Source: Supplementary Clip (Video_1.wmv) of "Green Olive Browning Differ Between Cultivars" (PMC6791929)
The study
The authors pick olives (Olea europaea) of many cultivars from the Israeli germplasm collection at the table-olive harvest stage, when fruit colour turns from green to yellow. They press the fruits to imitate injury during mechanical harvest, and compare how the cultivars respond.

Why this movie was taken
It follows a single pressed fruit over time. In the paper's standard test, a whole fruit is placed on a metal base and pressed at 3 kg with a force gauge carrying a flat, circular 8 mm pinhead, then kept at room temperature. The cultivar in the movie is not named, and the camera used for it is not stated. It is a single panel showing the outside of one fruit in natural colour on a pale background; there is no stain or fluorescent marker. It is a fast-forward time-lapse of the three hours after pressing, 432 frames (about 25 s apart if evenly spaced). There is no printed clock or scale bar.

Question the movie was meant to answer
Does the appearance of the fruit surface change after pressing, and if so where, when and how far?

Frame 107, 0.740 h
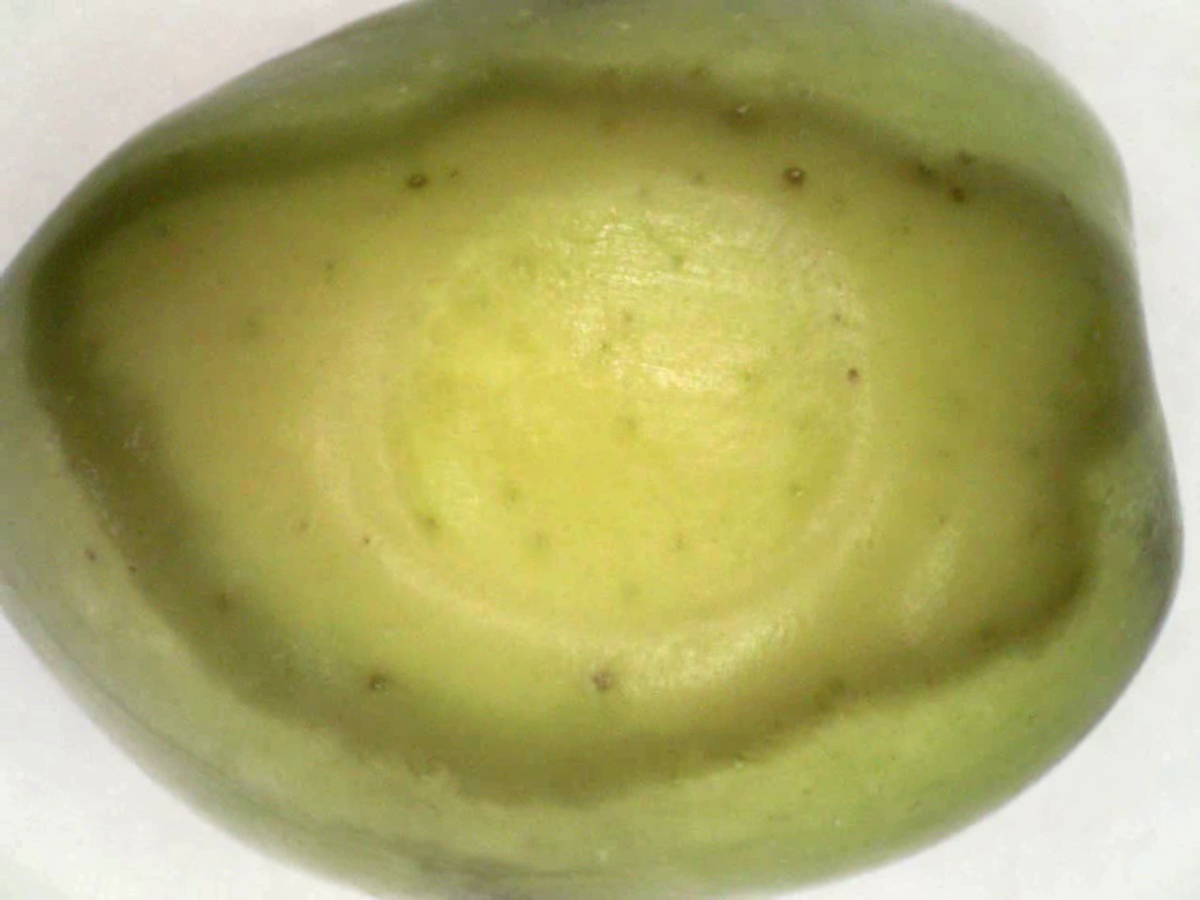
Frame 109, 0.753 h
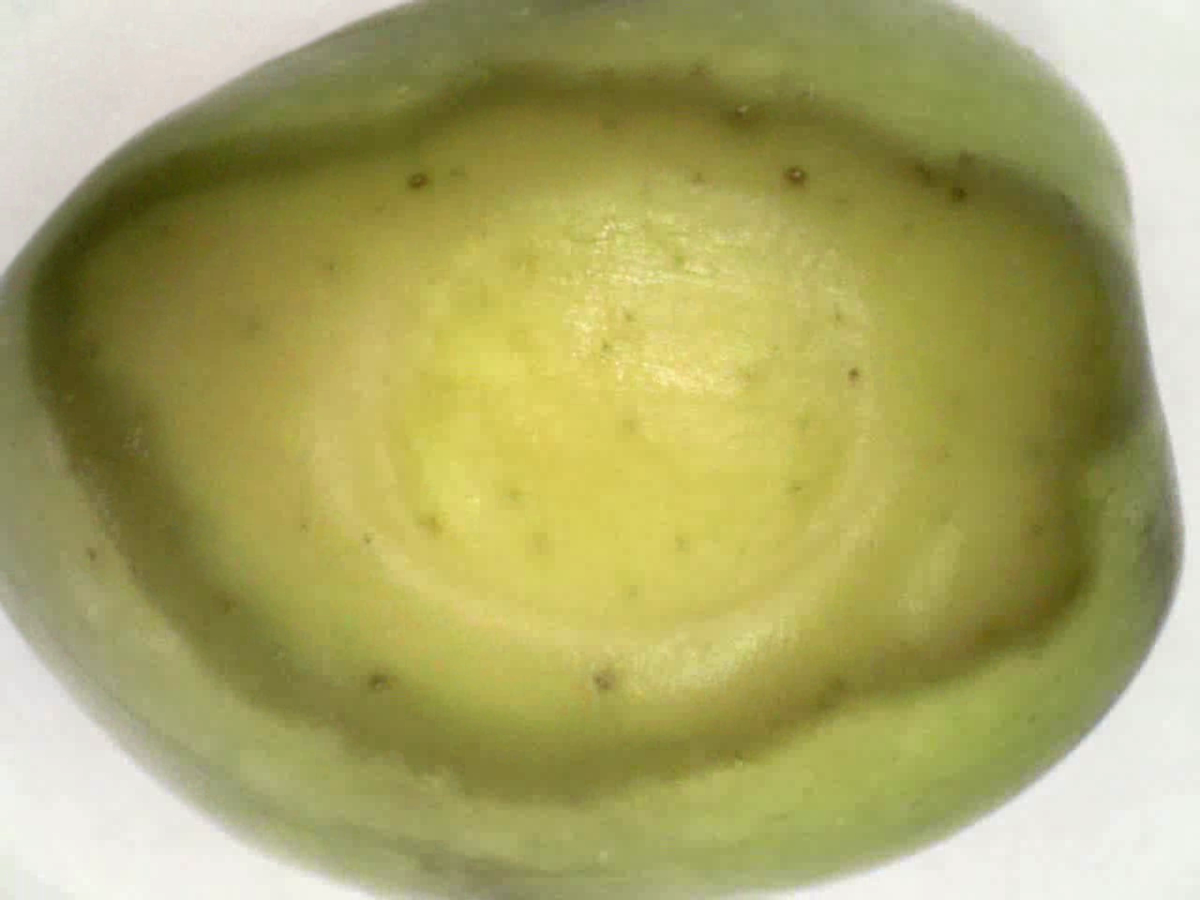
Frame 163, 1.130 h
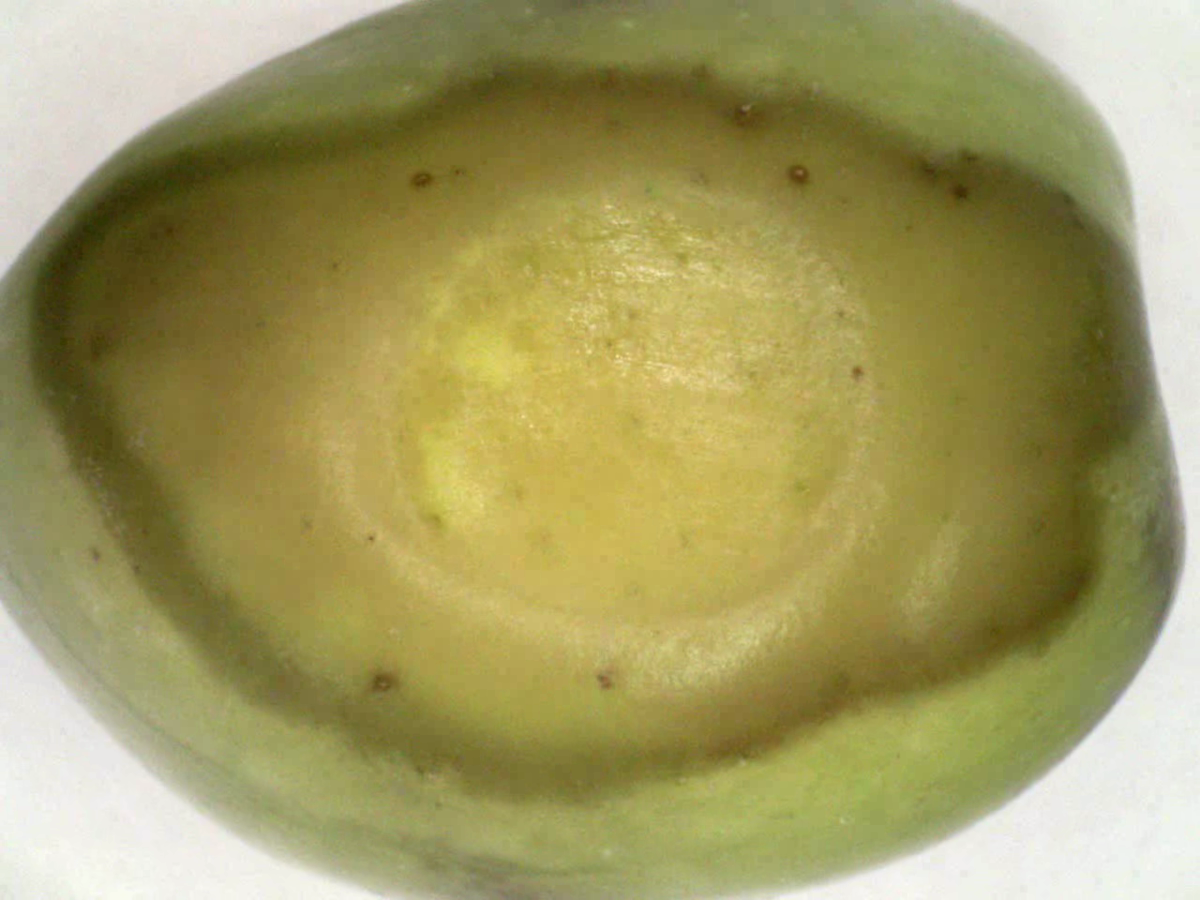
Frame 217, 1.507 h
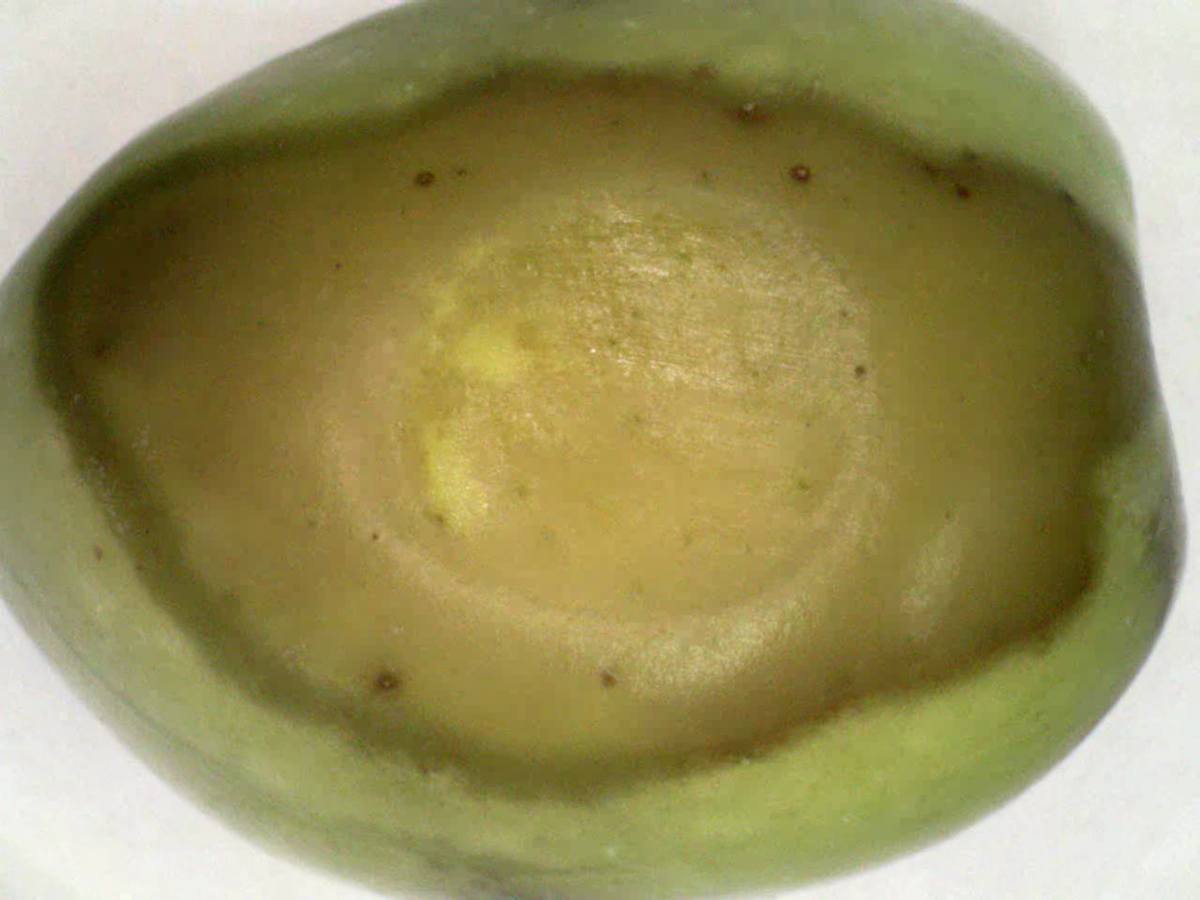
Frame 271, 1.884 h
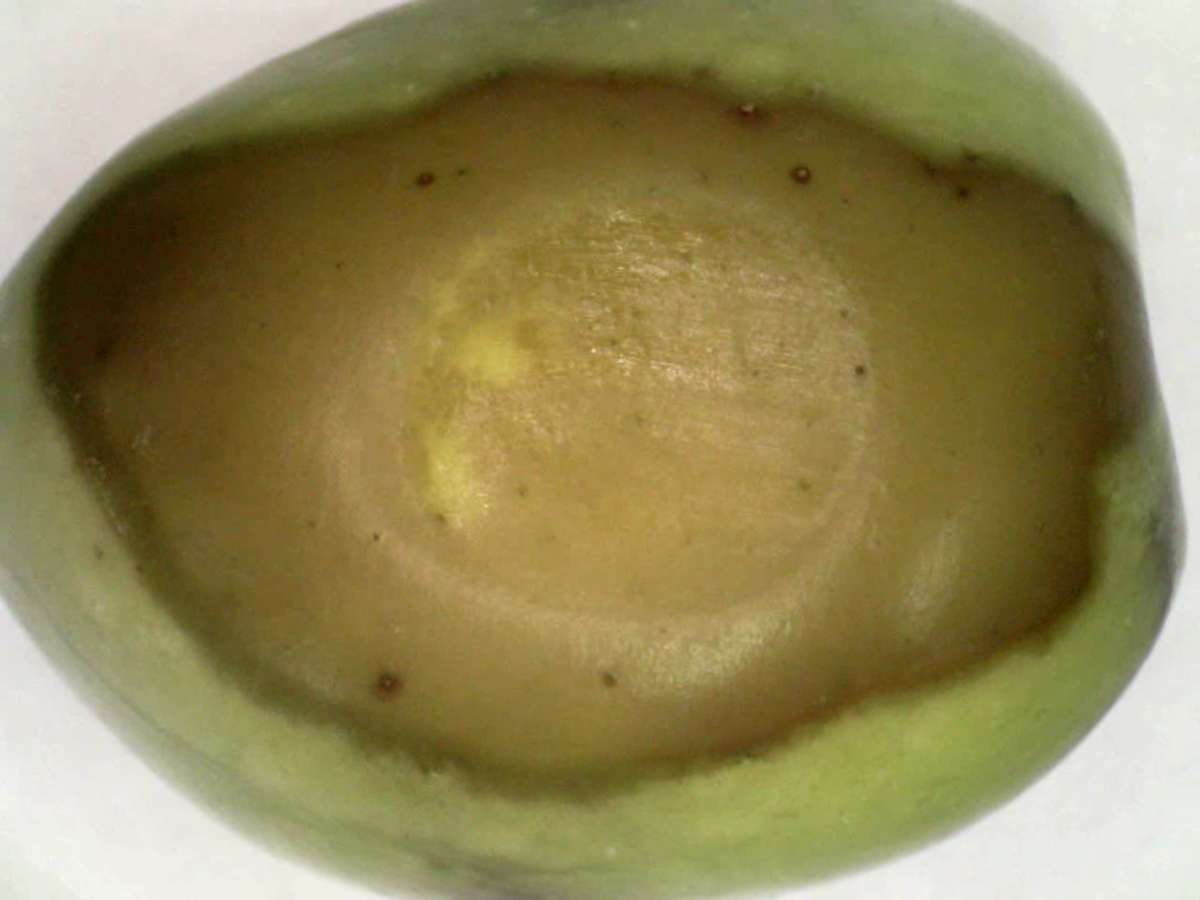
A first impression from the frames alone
A tan-to-brown front consumes the olive rim from inside while its outer edge stays pinned. Seen in frames: relative to two fixed specks, the rim's outer edge hardly moves while its inner edge moves outward, so the rim is clearly thinner by about 1.5-1.9 h and a thin remnant by 3 h. The inner edge is fairly sharp and gently scalloped around 1.1-1.3 h. A uniformly broken tissue oxidising everywhere at its own rate would fade without a moving edge. Inference: there may be two damage classes, with outer cells leaky or waterlogged but initially holding chlorophyll and failing later. Alternatively, enzyme, acid or quinone may diffuse from the core, or living flank cells may consume oxygen and supply reductants that delay browning next to them. The notes describe narrowing, but not this choice between a travelling front and delayed death.

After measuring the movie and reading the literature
Pale front moves outward within olive bruise
In one pressed olive the bruise outline is already set in the first frame; inside it, around 18 of 24 slices of the bruise, a brief halt or reversal of darkening moves outward and slows near the edge, and the later browning shows a much smaller delay outward.

Limits first: this is one fruit, and no viability, oxygen, section or spectral test can be made from the movie, so what follows is seen only as light and colour.

The bruise outline is visible in the first frame. After registration to 31 skin specks its edge moves 1-6 px in three hours on the five lines that could be tracked (of eight), while the inner edge of the dark rim moves 13-38 px towards it. The reader's geometry is right, but the rim is thinned, not consumed.

The moving edge is an event at each place: darkening pauses or reverses, then resumes. It comes later nearer the margin in 17 of 18 testable sectors with rho below -0.8, and all 18 exceed a null in which every position shares one time course. The same detector finds 0 of 48 events on unbruised flank. Six of 24 sectors, at the upper right, show no front. On the left it slows from about 150 to about 20-30 px/h and stalls short of the margin.

It is not simply the browning front. The event is delayed 1.20 h per 100 px outward; early redness is not (median -0.02 h), and stronger redness is delayed 0.35 h, less than the front in 18 of 18 sectors. But the separation is incomplete: on the lower-left to upper-left side stronger redness lags by up to 0.75 h per 100 px, and the outermost ~20 px redden late. Nor is it everywhere a brightening: raw red rises in 158 of 232 events, all three channels in 74.

My preferred reading, at about 45%, is a gradient of delay: tissue further from the press head, injured less, changes opacity later. The edge sharpens as it slows and generally fits a plateau better than sqrt(t). Against it, a plain time shift aligns the pulses slightly better than time-scaling, which suits something moving outward, or up from the deep rupture shown by SEM. Relief is a lesser rival: the effect is stronger on one side, though most specks near it move little. Protection by a living flank could explain only the outer margin and is untested.

The paper, with all figures opened, gives endpoints and says spots spread to final size by 3 h. The nearest paper opened, on bruised peach, separates scattering from colour but has no spatial front. What is left as new is the ordered, slowing event inside a preset outline. Older olive bruise studies could not be read. Staining and reflectance spectra across the rim at 0.5, 1 and 2 h, in several fruits, would decide.

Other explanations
1. Transport of fluid, acid, quinone or oxygen outward, or up from the deep rupture (about 30%). For: ordered arrival in 18 sectors; time-shift alignment; SEM shows deep mesocarp rupture under intact exocarp. Against: exponential approach to a plateau fits better than sqrt(t) in 8 of 9 sectors and the edge sharpens. But start point is unknown and a sink at the margin could stop diffusion.

2. Browning front, as the first reader had it (about 10%). For: +0.12 redness is delayed outward by 0.26-0.75 h per 100 px in ten sectors on the lower-left to upper-left side. Against: the luminance delay is larger in 18 of 18, and early redness has no consistent order (median -0.02 h).

3. Living flank slowing browning: could explain the outermost ~20 px only; untested.

4. Surface relief or lighting (about 12%). For: grey rise and strength are one-sided; six upper-right sectors lack it; one speck near the silhouette shifts 9 px. Against: others near the front mostly shift 1-4 px (one 5 px); edge follows the margin and lingers round a lenticel.

5. Exposure, drift or compression artefact (under 3%): flank control 0 of 48; raw red agrees in 158 of 232.

6. One shared time course (in-place fading): rejected in 18 of 18 testable sectors, although it holds 97-98% of variance because overall darkening dominates.

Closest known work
Nearest opened: PMC7916705 (by passages), bruised peach: scattering falls and absorption rises, optical change before visible colour at 4 h; it cites kiwifruit whose scattering falls then rises after bruising (16-day study). Same: scattering and colour are separable. New here: a spatially ordered, slowing event within a bruise over about 0.3-2 h.
PMC6791929 (source, opened): same fruit, endpoint area only.
PMC5994216 (by passages): bruised lettuce, strip of cell death and browning by the wound, later senescence elsewhere; days, no tracked edge.
PMC8498074 (by passages): olive drops, bruise at 24 h; no kinetics.
PMC10525835 (by passages): olive PPO activity tracks browning across cultivars; no spatial kinetics.
Jiménez et al. 2011/2013/2016, olive bruise time courses cited by the source, were not found and not read; they could already describe this.

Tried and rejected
- My first wording, that browning is almost simultaneous across the front, was too strong: +0.12 redness lags in the lower-left, left and upper-left sectors.
- My first wording, that all channels brighten, holds for 74 of 232 events only.
- Window phase correlation was dragged by the moving edge; replaced by specks.
- Steepest-gradient edge finding jumped between features.
- Fitted laws do not identify a mechanism; 1/t slightly beats exponential in three of nine sectors.
- Time-shift versus time-scaling collapse slightly favours the shift, against my preferred reading.

